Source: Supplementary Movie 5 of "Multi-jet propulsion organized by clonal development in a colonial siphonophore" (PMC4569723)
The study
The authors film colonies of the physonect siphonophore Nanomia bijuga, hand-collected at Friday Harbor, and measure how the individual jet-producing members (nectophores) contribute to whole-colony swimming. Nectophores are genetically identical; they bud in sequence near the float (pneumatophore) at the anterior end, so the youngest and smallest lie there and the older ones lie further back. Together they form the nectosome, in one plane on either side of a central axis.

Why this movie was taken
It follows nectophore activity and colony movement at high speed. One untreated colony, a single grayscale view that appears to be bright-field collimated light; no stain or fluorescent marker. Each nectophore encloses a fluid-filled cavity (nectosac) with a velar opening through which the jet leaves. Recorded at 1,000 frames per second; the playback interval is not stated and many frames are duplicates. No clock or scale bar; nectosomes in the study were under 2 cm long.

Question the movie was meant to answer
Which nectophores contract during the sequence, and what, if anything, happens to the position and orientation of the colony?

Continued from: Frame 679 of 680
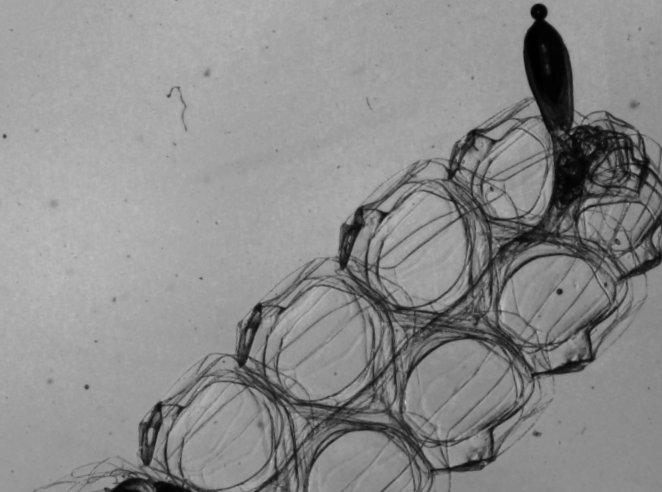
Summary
The Nanomia nectosome is a row of genetically identical jet propellers, and this one is steered mostly by a small, young member near its front. The nectophore opposite the folded bud everts its velum as an outward nozzle at about frames 25–35, and its nectosac then narrows and darkens until about frame 155. The velum folds inward within some ten frames and refilling begins, probably through mesogloea recoil: fast at first, then tailing off, with the bell nearly round by about 285 and its mouth closed by 367. The second jet starts at about 370 and ends at about 475, and refilling is nearly complete by 659. No third pulse follows by frame 679.

The colony swings toward the bud-bearing flank during both jets and keeps turning through both refills, totalling about 45 degrees. It turns at about 12–13 degrees per 100 frames at the height of each jet and coasts at about 6 falling to 4. During each jet the front flexes ahead of the older bells, then falls back into line during refill. The colony also moves forward by nearly two nectophore spacings along its curved path, mostly in the coasts and later jet phases. Frame numbers cannot be converted reliably to time here.

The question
Among the members clearly in view, only the young anterior nectophore opposite the bud contracts, and it does so twice (about frames 25–155 and 370–475). The older bells stay rounded. The colony turns away from the firing flank by about 45 degrees, while its front moves sideways and the colony gains some forward ground (compare 1, 175, 367, 505 and 679).

The movie answers clearly which visible member fires and that the colony turns. Turning at least doubles its rate when each jet starts, which supports the jet as the cause, and in other Nanomia turns typically only one anterior nectophore fires (PMC6784285). It answers only partly for the whole colony, because some posterior bells are out of view for part of the movie. The opaque tissue that enters behind the oldest bell (641–679) is probably the front of the siphosome, not a contracted nectophore. Hidden members could still have contributed, especially to the advance.

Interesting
1. The pneumatophore ends within about three degrees of its starting angle although the stem turns 45 degrees (frames 1 and 679). It tilts back by about ten degrees during each jet and returns during refill. Drag can explain the tilts, but the repeated return could reflect buoyancy holding it upright; resting Nanomia hang vertically from the float (PMC13327542). I am confident of the bend and unsure of its cause, since gravity's direction is not given. Filming turns in vertical and horizontal planes, or with the float deflated, would separate these.

2. The firing nectosac deforms unevenly, with a deep concavity on the float side (frames 175, 463 and 505). Uneven muscle or mesogloea could help aim the jet. I am moderately sure of the asymmetry, though one projection may exaggerate it. Two-angle filming, particle velocimetry and muscle staining would test this.

3. The front flexes ahead of the older bells in both jets and realigns in both refills (81–141 and 403–505). An elastic stem could store part of each impulse and pass it on to the rest of the colony after the jet ends, and entrained water could then sustain the turn, which slows by only about 30% between 549 and 679. I am sure of the flexing and slow decay but not of how much each contributes. Whole-colony filming with flow measurement, and tests of stem stiffness, would decide.

